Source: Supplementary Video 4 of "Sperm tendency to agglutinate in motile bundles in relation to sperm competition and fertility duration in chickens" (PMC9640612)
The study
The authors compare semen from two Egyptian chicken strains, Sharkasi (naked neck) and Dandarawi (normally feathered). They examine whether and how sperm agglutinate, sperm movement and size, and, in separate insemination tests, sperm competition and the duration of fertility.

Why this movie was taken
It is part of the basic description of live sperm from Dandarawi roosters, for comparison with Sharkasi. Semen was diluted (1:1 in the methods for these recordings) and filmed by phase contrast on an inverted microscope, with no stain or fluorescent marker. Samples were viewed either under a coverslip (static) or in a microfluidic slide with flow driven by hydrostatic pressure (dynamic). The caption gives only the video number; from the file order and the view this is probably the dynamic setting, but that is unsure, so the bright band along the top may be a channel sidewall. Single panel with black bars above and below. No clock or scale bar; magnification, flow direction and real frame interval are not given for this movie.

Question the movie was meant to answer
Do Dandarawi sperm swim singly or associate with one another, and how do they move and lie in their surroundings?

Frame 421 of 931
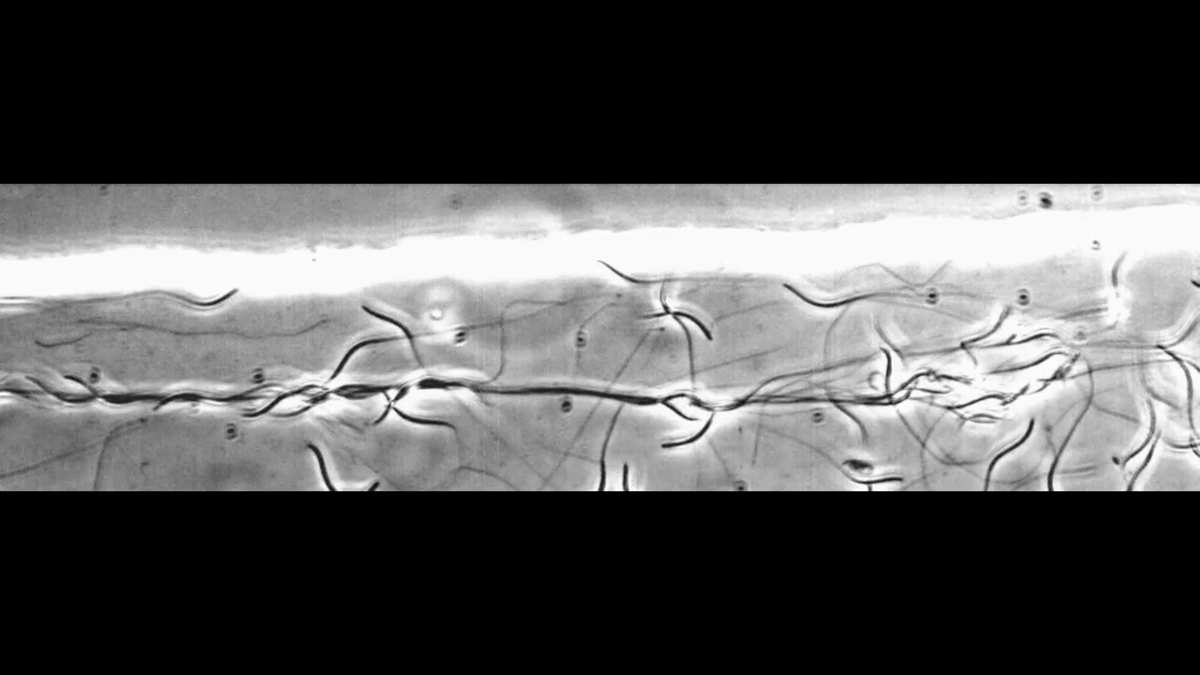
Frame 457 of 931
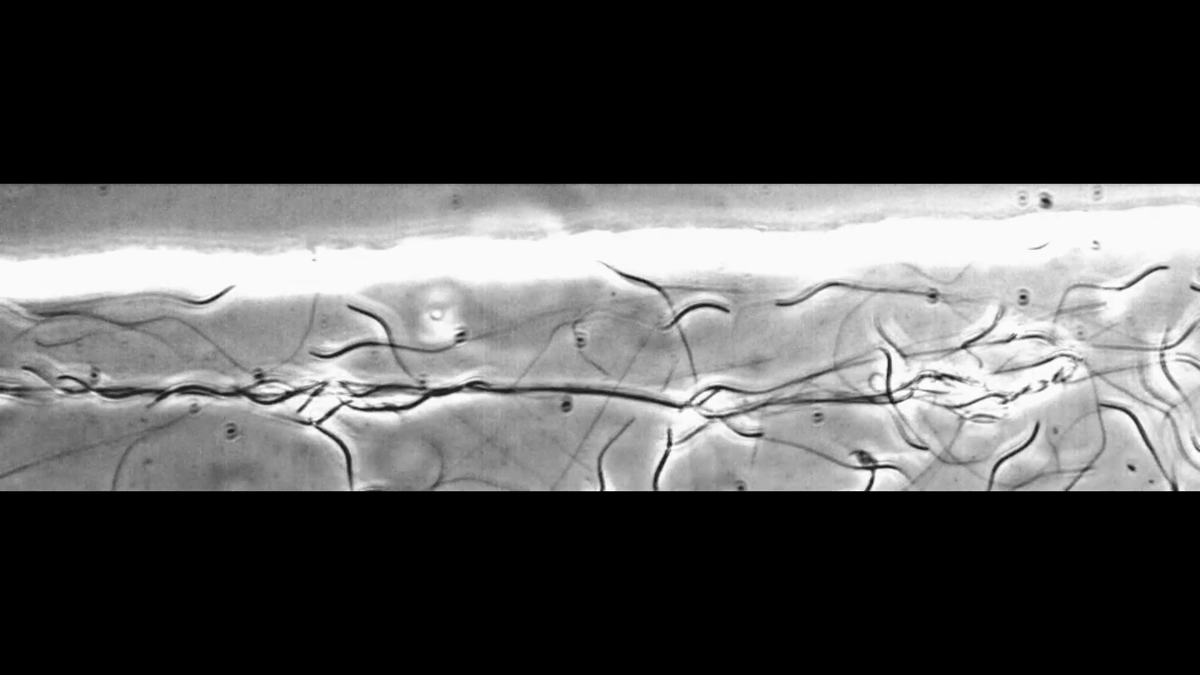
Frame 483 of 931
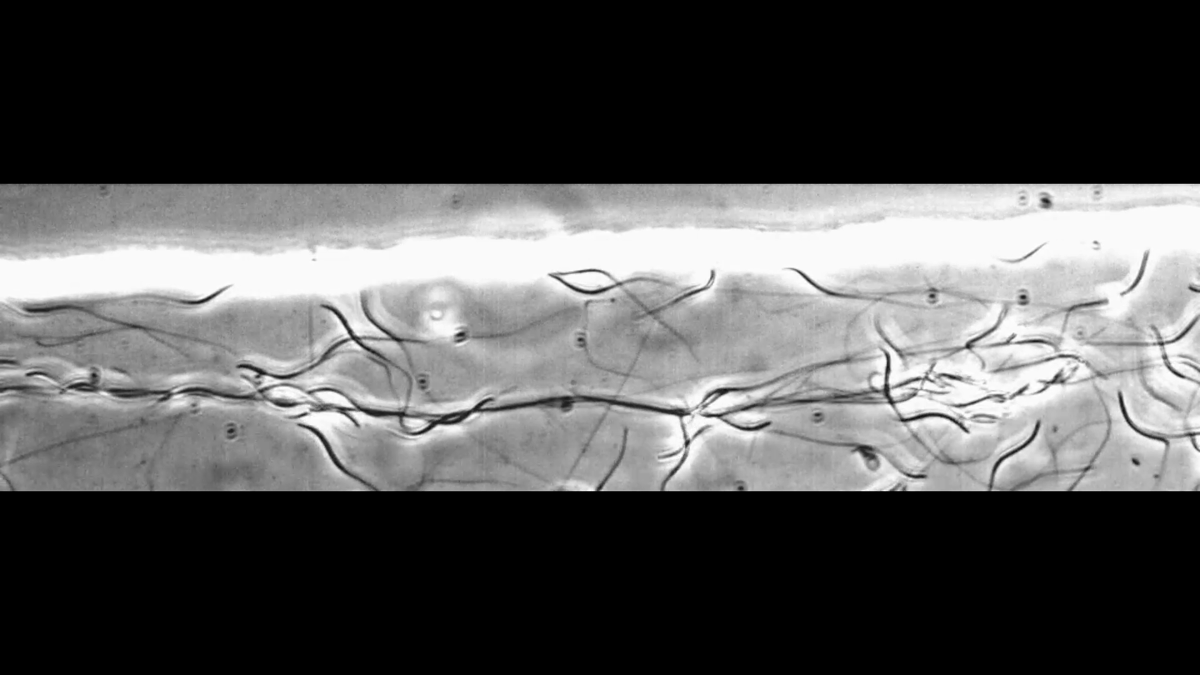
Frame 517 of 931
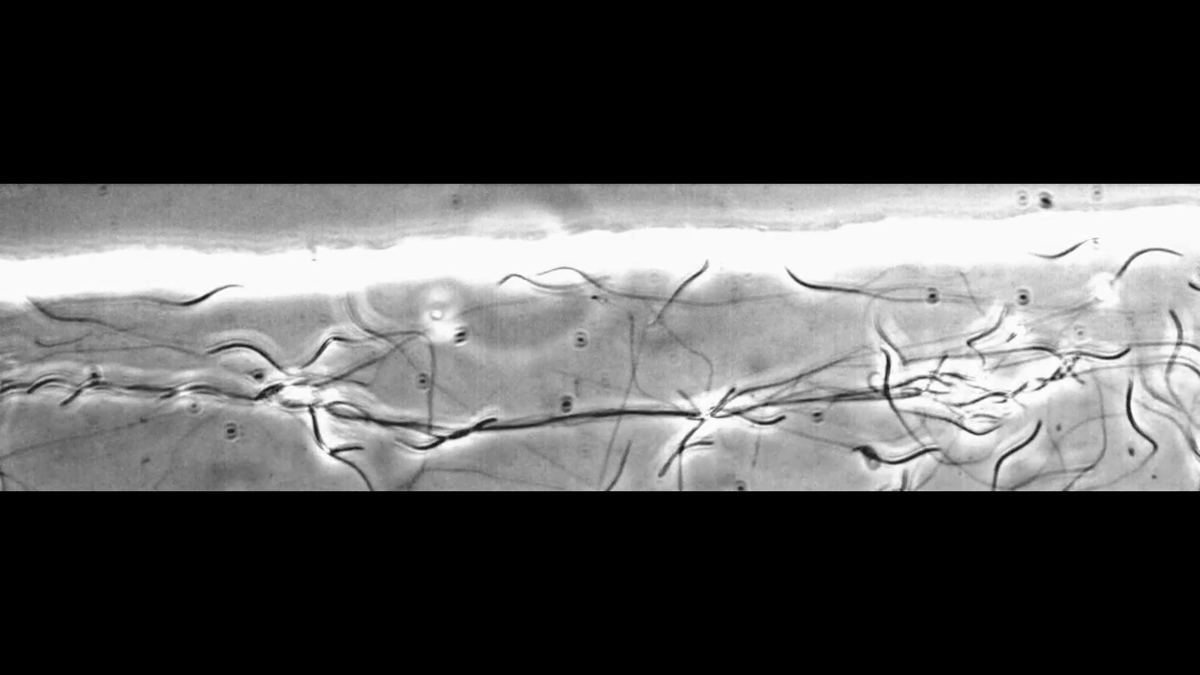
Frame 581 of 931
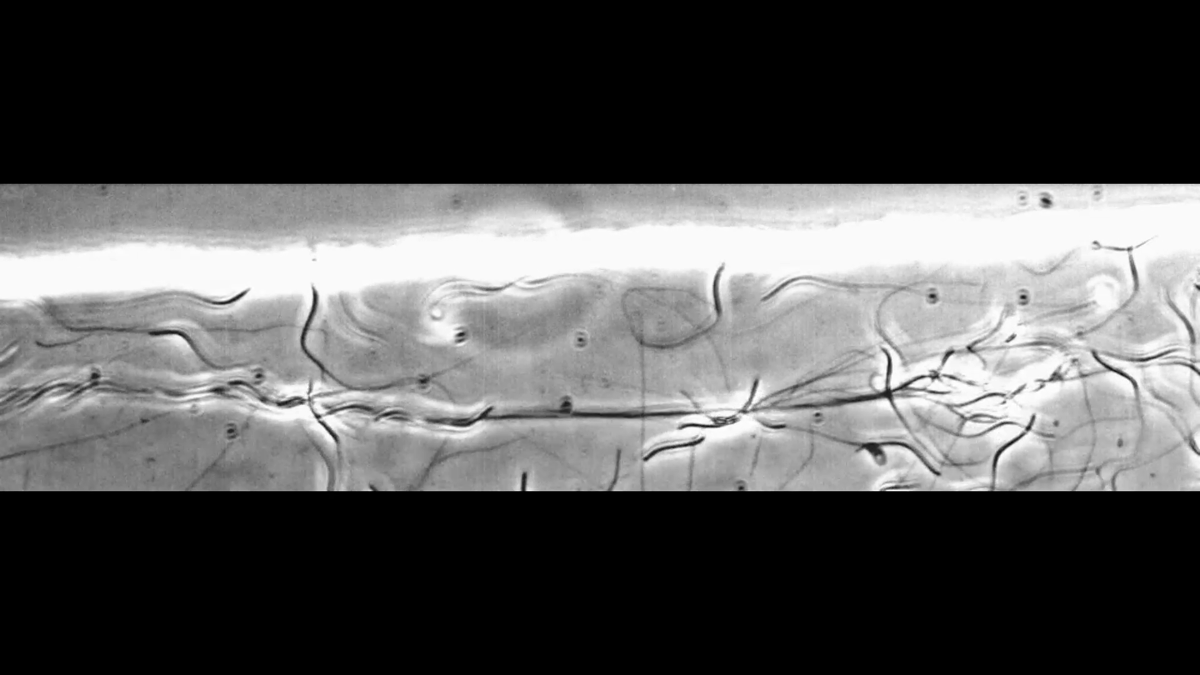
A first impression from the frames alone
The cable sways sideways past a fixed mark and lifts locally in depth, so it looks like a suspended, tensioned thread. Seen: the mid stretch is on the wall side of a fixed dust spot around frames 399-457 and on the far side by frames 559-612, while staying nearly straight between nodes. In the close-up the cable blurs at frames 505-559 and is sharp again by 611, while the wall sperm and dust beside it stay sharp. That is local depth movement, not a general focus change. Inference: a fixed scratch, channel edge or sperm line glued to glass cannot move this way, which weakens the 'surface edge' option left open in the notes. Straightness between nodes suggests tension, perhaps from sperm pulling at the nodes, carried by overlapping tails or an elastic strand.

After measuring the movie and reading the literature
Sperm cable sways sideways but does not visibly lift
In one movie of Dandarawi rooster semen, a thread that looks like stuck-together sperm tails swings sideways once while the specimen stays put, but the claimed lift out of focus is not seen, and motile threads of joined sperm were already described by the authors.

Two things this movie cannot show come first: nothing here measures force, so tension and the cause of motion are untested; and there is no z-stack, so suspension in depth is untested. What remains is one swing of one cable in one movie.

That swing is real. The dark thread's middle stretch moves some 35-38 px from the wall side of a dark speck to the other side, then partly returns. The deflection is local: 56 px near the left cluster of heads, 38 px at x=500, 16 px at x=620, nearly nothing by x=800-860 and little left of x=280. Heads in the left cluster splay and rearrange at the same time. An apparent delay towards the right did not hold up: fitted lags rise to 6-8 frames, then fall to 2-4.

The first reader's reference was wrong, though the conclusion survives. 8 of 10 specks tested recur at the same pixels in Supplementary Video 2, so they belong to the optics and cannot exclude stage drift. Specimen features do: a faint stuck sperm and a bright body sat still in 12/12 averaged samples, with sd 0.36 and 0.23 px over 151 single frames despite a few outliers when matches were poor. A scratch, channel edge or glued line is excluded for this stretch.

The claimed lift in depth is not seen. At frames 505-559 the cable is no wider than before, whereas a synthetic 2 px blur would clearly widen it; a lift equal to about 1 px of blur is not excluded, and contrast on the right part does drop somewhat. It is paler on the left at frame 611, where it parts into strands. Only the right node softens, for reasons I cannot tell apart.

Tension has mixed evidence. The stretch is bowed by up to 9.5 px, then straightens to 1-3 px at frames 511-611, then bows again to 4.6 px at 651. Jitter is shared only over tens of pixels. I infer a flexible bundle of adhered tails moved by rearranging heads; flow may help and was not measured.

This is largely expected. The source describes thread-like bundles in both strains, fewer and thinner in Dandarawi (Figs 1-3). PMC9338266 describes adhered tails, anchoring heads and free heads dragging bundles. A Video 2 bundle also shifts about 70 px, but against optical specks only. What is left as new is a small measured detail. The useful by-product is a warning: these specks are not specimen landmarks.

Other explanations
1. Stage or image motion: rejected (under 2%); specimen features steady, shift controls work.
2. Fixed scratch, channel edge or sperm line glued along its length: rejected for this stretch (under 2%); it moves tens of px, bends and splits.
3. Apparent sway from switching between strands: about 5% for the main swing, where the line is continuous; real at frames 600-760.
4. Fluid flow pushing the thread: about 15%, alone or contributing. Flow was not measured. A deflection peaking near one node while that node rearranges favours heads, but is not a test.
5. Local depth movement: mid cable, nothing comparable to a 2 px blur, smaller lift not excluded. Right node: softening and halo may be depth, motion or crowded heads; cannot tell.
6. An elastic secretion strand as main load bearer: about 10%; the authors report an agglutinating coat; no direct evidence here.

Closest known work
PMC9338266 (opened), same group, Sharkasi: nearest. Same: threads of wrapped, adhered tails; heads adhering to walls and debris; interconnected threads and nets; free heads that drag the bundle or act like paddles. Left as new: only a measured sideways swing of one stretch between nodes, in Dandarawi semen.
PMC9640612 (opened), the source: Dandarawi bundles noted, sway not measured.
PMC5466690 (not opened, abstract): bovine sperm in dynamic clusters in viscoelastic fluid; no held thread.
PMC13031697 (not opened, abstract): flagellar synchronisation in sperm bundles; no held thread mentioned.

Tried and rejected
Wall phase correlation failed its shift control; replaced by template and edge tracking. Optical specks as specimen reference: rejected. A delay travelling rightwards, first suggested by half-times: not upheld; half-times themselves fall back to 479-481 at x=640-660, and fitted lags shrink beyond x=605. Right-node halo centroid as driver: weak. Blur at 505-559 with recovery at 611: cable-region sharpness instead declines, 4.60, 4.27, 4.23, 3.81, 3.87. Search for a specimen-fixed mark in Video 2: none usable found. Mid-cable track near x=566 is contaminated by the speck and was left out of the main measures; tracks at x=490-510 before frame 330 followed another strand.

